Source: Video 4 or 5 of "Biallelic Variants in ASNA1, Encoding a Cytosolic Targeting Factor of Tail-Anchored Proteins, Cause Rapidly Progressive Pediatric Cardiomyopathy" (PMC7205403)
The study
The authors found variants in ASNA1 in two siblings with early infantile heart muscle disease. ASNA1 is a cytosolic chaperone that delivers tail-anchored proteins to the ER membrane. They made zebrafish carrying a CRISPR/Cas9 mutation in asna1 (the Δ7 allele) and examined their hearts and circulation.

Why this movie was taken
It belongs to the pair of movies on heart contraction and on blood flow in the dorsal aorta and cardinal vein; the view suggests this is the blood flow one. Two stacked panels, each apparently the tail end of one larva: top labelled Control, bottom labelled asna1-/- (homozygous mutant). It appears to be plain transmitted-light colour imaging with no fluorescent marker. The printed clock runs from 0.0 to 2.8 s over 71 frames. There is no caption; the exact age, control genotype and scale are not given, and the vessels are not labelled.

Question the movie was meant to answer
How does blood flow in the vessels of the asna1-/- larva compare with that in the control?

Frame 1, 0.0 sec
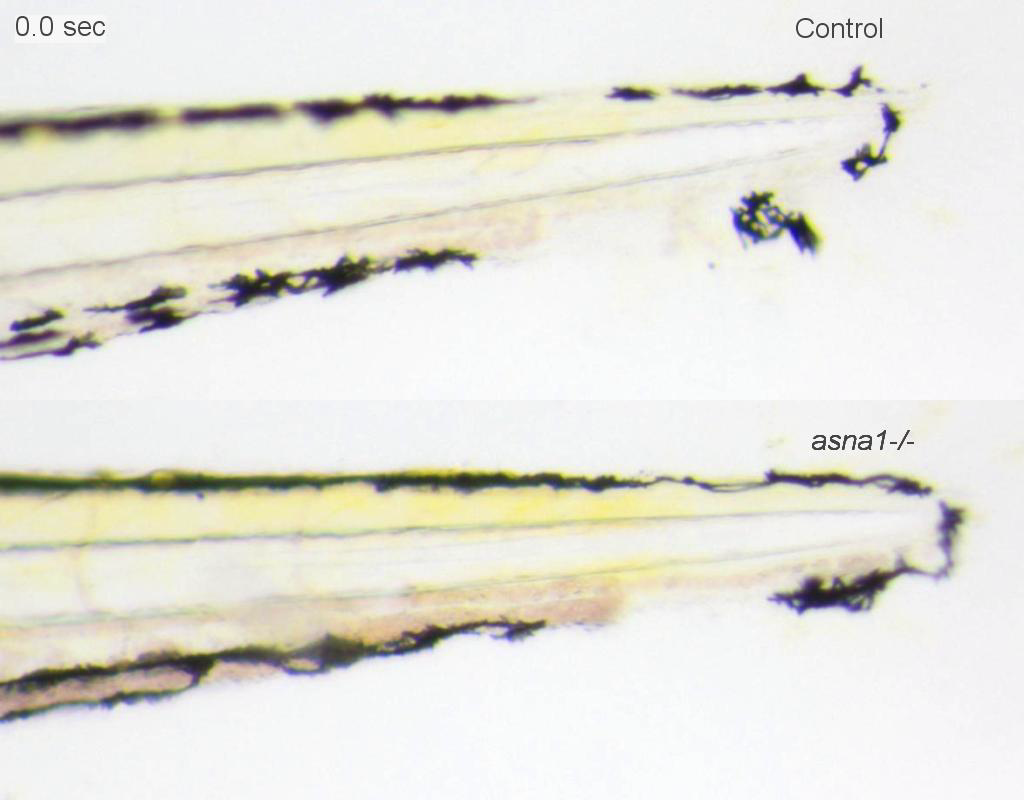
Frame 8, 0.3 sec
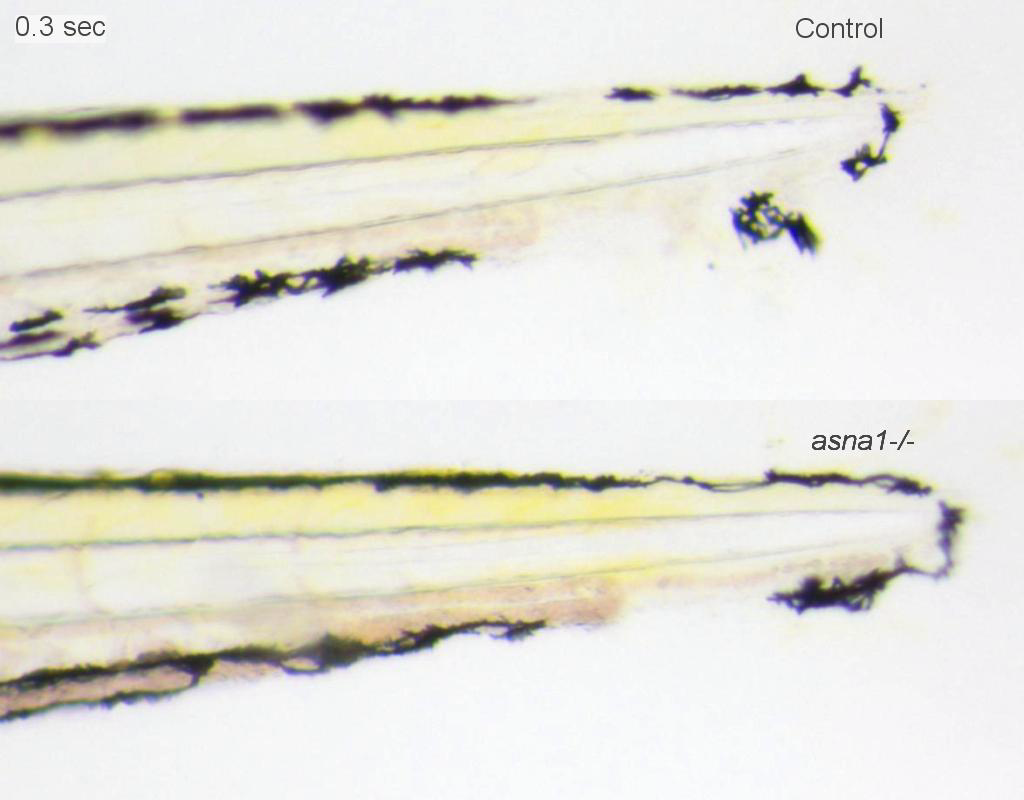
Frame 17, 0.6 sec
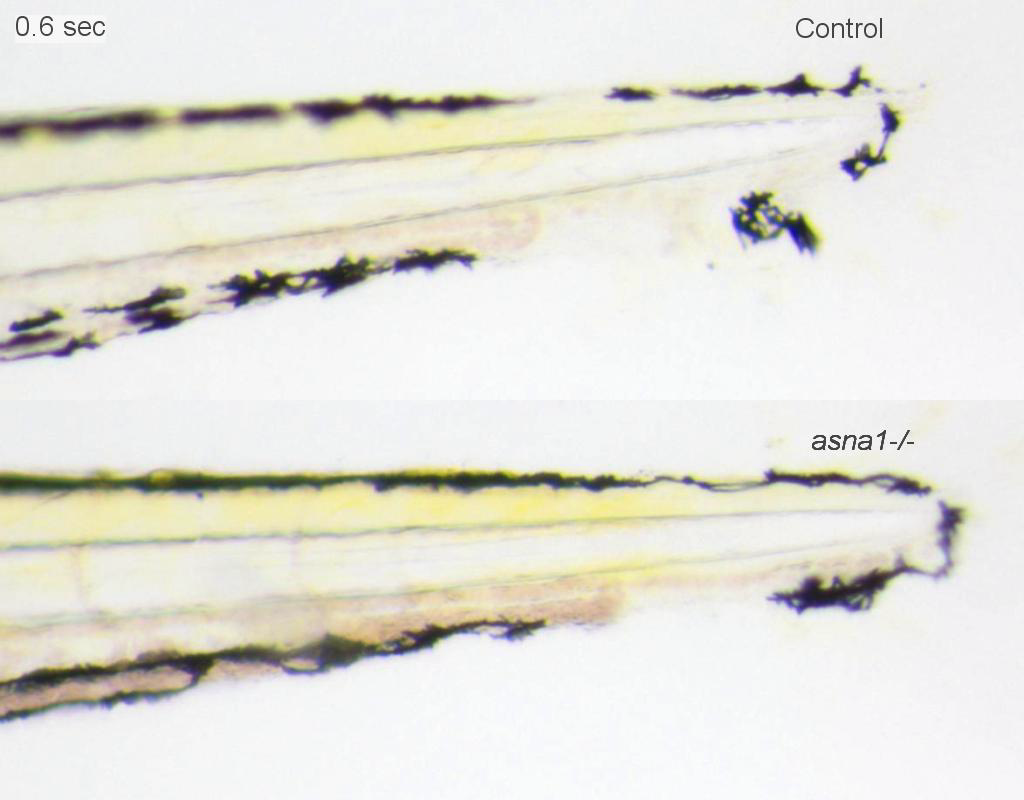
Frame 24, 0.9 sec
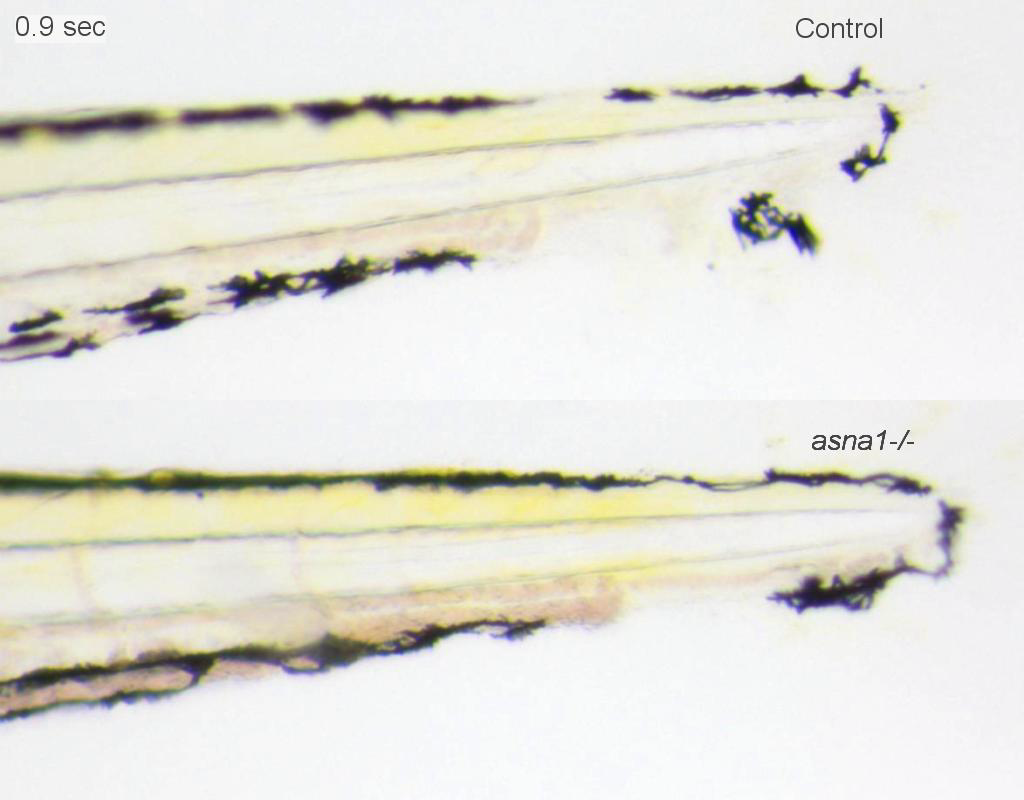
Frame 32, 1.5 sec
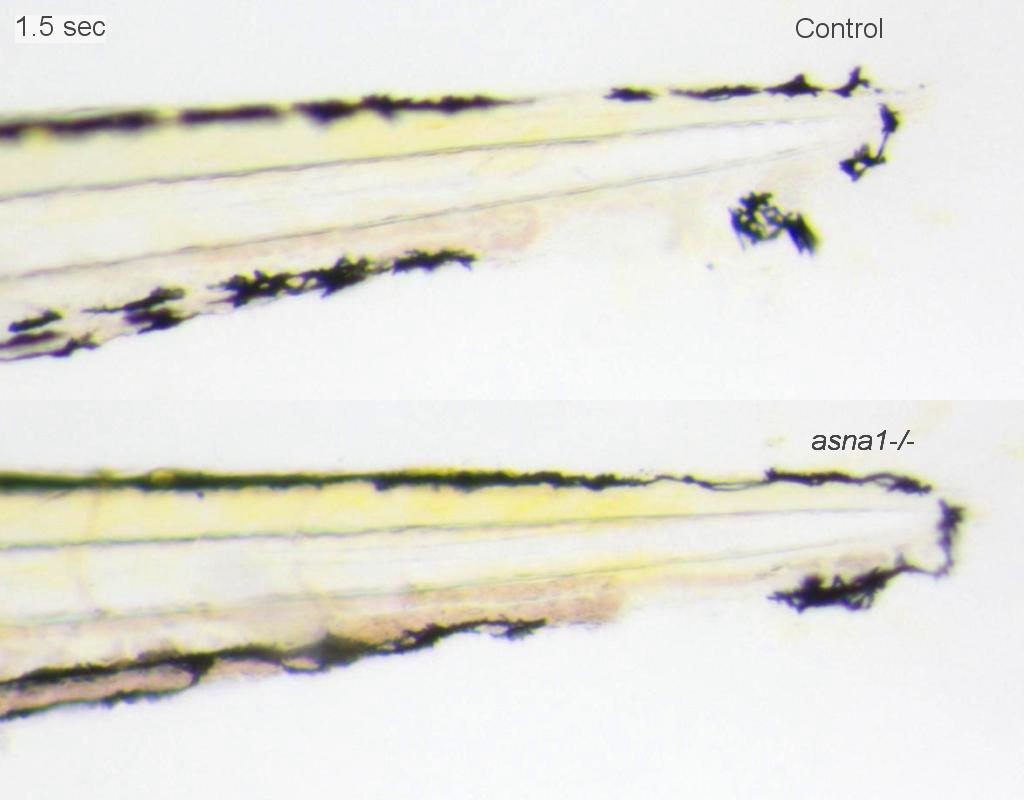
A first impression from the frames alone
Venous flow is slowed far more than arterial flow in the mutant. Seen (earlier tracking): mutant aortic cells run at about one third of control speed but venous cells at about one seventh, and the mutant vein moves at only a third to a half of its own aorta, whereas the control's two streams nearly match. Established: in a closed loop at steady state, what enters this tail must return, so uniform slowing by a weaker pump should slow both vessels by a similar factor. Inference: the mutant's venous bed has a larger total cross-section (congested or distended vein, or more parallel channels), or the tracked clumps hug the wall while faster cells are missed. Raised filling pressure from a failing heart is one possible cause; incomplete venous remodelling is another.

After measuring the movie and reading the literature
Mutant tail vein slows more than its artery
In the single fish larva lacking asna1 that was filmed, tail-vein blood ran about seven times slower than in the single control larva while tail-artery blood ran about three to four times slower; the mutant's vein looks wider and darker with blood, but why, and whether other larvae share this, is untested.

First, the limits: one mutant and one control larva were filmed, and no other movie shows tail vessels (7, 8). Whether the effect belongs to the genotype, and what causes it, cannot be tested here.

Within this pair the observation holds. The first reader said the asna1-/- vein is slowed far more than its aorta. Two frames (32, 35) are misplaced copies and were dropped (1, 6). After registration (9), streaks along the vessels (13) give a control aorta of 18.8 px/frame distally and vein of 17.2; the mutant aorta moves 5.4 and its vein 2.2 (16). Beside the tail turn the vein/aorta ratio is 1.04 (0.99-1.10) in the control and 0.56 (0.53-0.60) in the mutant, falling to 0.42 further forward (39) and 0.27 beyond (16). Distances scale with frame gap, so aliasing is unlikely (14, 39). Three of three mutant sites lie below all three control windows. The margin is thin, however: one control window gives about 0.6 (14, 15), so 'nearly match' describes only part of the control tail.

The likeliest reason is geometric. Blood entering the tail must leave it, so a slower vein needs more cross-section or more cells. The mutant's moving venous stream is 29-35 px wide beside a 19-21 px aorta; the control's distal streams are 24 and 22 (19). With round vessels assumed, mutant venous flow is 1.17, 0.79 and 0.70 of aortic flow, roughly balanced but drifting (19). Profiles peak in mid-lumen (15), against wall-hugging clumps. Absorbance is about double the control's in both vessels (16). Contrary results: absorbance with local baselines overshoots balance (19), the mutant vein is narrower by absorbance (20 px) than by motion (39), and an injected stream at 6-10 px/frame mostly escaped detection (20). Larger lumen is thus supported, not shown.

Back-pressure from a failing heart fits the paper's reduced fractional shortening (12); delayed venous remodelling in a small, slow-flow larva fits as well. Ordinary variation is the main rival. The printed clock is doubtful, since pulsation reads 4.8-5.7 Hz (16) against about 124 beats/min (12); ratios survive, absolute speeds do not.

The paper reports slower flow in aorta and cardinal vein (11), but scored only the aorta, by eye (18, 28), and Figure 5 plots no vein (12); Supplemental Figure 2 shows hearts (29). The nearest opened paper has red cells accumulating in the caudal vein plexus with poor cardiac flow after slc39a5 loss (37). What remains new is a measured ratio in one larva. Its use is practical: venous speed and width may be worth measuring in siblings.

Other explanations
1. Individual or positional variation, not genotype (about 40%). n = 1 each; the ratio varies from 0.27 to 0.56 along the mutant and about 0.6 to 1.04 along the control, so the gap between the ranges is small. General knowledge, not tested here: a vein slower than the aorta is ordinary in larvae.
2. Missed venous stream in another plane or under pigment (about 10-15%). For: an injected faint stream at 6-10 px/frame mostly gave no separate peak, even at 70% contrast for 10 px/frame; only 16 px/frame was seen, from 35% contrast (20). Against: near-balanced flow by width; no second moving stream between aorta and vein proximally (15).
3. Wall-hugging clumps tracked instead of the core (about 5%). Against: row profiles peak at 2.2-2.7 px/frame inside the lumen and fall at the edges (15).
4. Frame-order, aliasing or correlation artefact (under 3%). Bad frames excluded; lags scale (14, 39). The clock is doubtful: pulsation 4.8-5.7 Hz (16) against about 124 beats/min in the paper (12); speeds in mm/s are unsafe, within-fish ratios are not affected.
5. Intersegmental vessels returning blood elsewhere (about 10%, contributor). Against: the gap persists at the tail turn. For: it grows forward in the mutant.

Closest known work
Nearest: PMC7653363 (opened, 37), slc39a5 loss in zebrafish: reduced cardiac blood flow with red cells accumulating in the caudal vein plexus at 48-72 hpf and reduced venous angiogenesis. Same: cell-laden caudal vein with poor circulation. Different: gene, age, no arterial/venous speed ratio in passages read. Left as new: only the measured ratio in one asna1 mutant larva.
PMC7205403 (source, opened, 11): both vessels slower, no comparison between them.
PMC10721208 (opened, 31, 36): 2 dpf trunk model; mean flow matched between caudal artery and vein by mass conservation; notes high variance in vein data, which supports rival 1.
PMC12586624 (opened, 38): adult zebrafish heart failure; no tail-vein speed in passages read.
PMC12694866 (opened, 33): ASNA1 in cardiomyocytes; cites the 2019 fish result only.
PMC7946990, PMC7492806 (opened, 30, 32): larval blood-flow measurements; no artery/vein comparison in passages read.
PMC8318303, PMC8564058 (abstracts only, 23): flow-dependent caudal vein pruning and plexus formation.

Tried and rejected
Pooling all 71 frames (two are misplaced copies). Absorbance as a flux measure: local-baseline mutant values (3.6-12) would not balance, zero-baseline values roughly do, so it proves neither (19). Green absorbance in the pigmented mid segment: meaningless. Mid-segment vein FWHM: corrupted by pigment (39). Control proximal flow integrals (0.25 and 1.41): vein hidden by pigment, or aorta at the search limit; not used (19). Per-frame control proximal vein speeds: some hit the 40 px limit (16). Absolute speeds in mm/s: no scale, doubtful clock. Hidden-stream test: negative result not decisive below 16 px/frame (20).

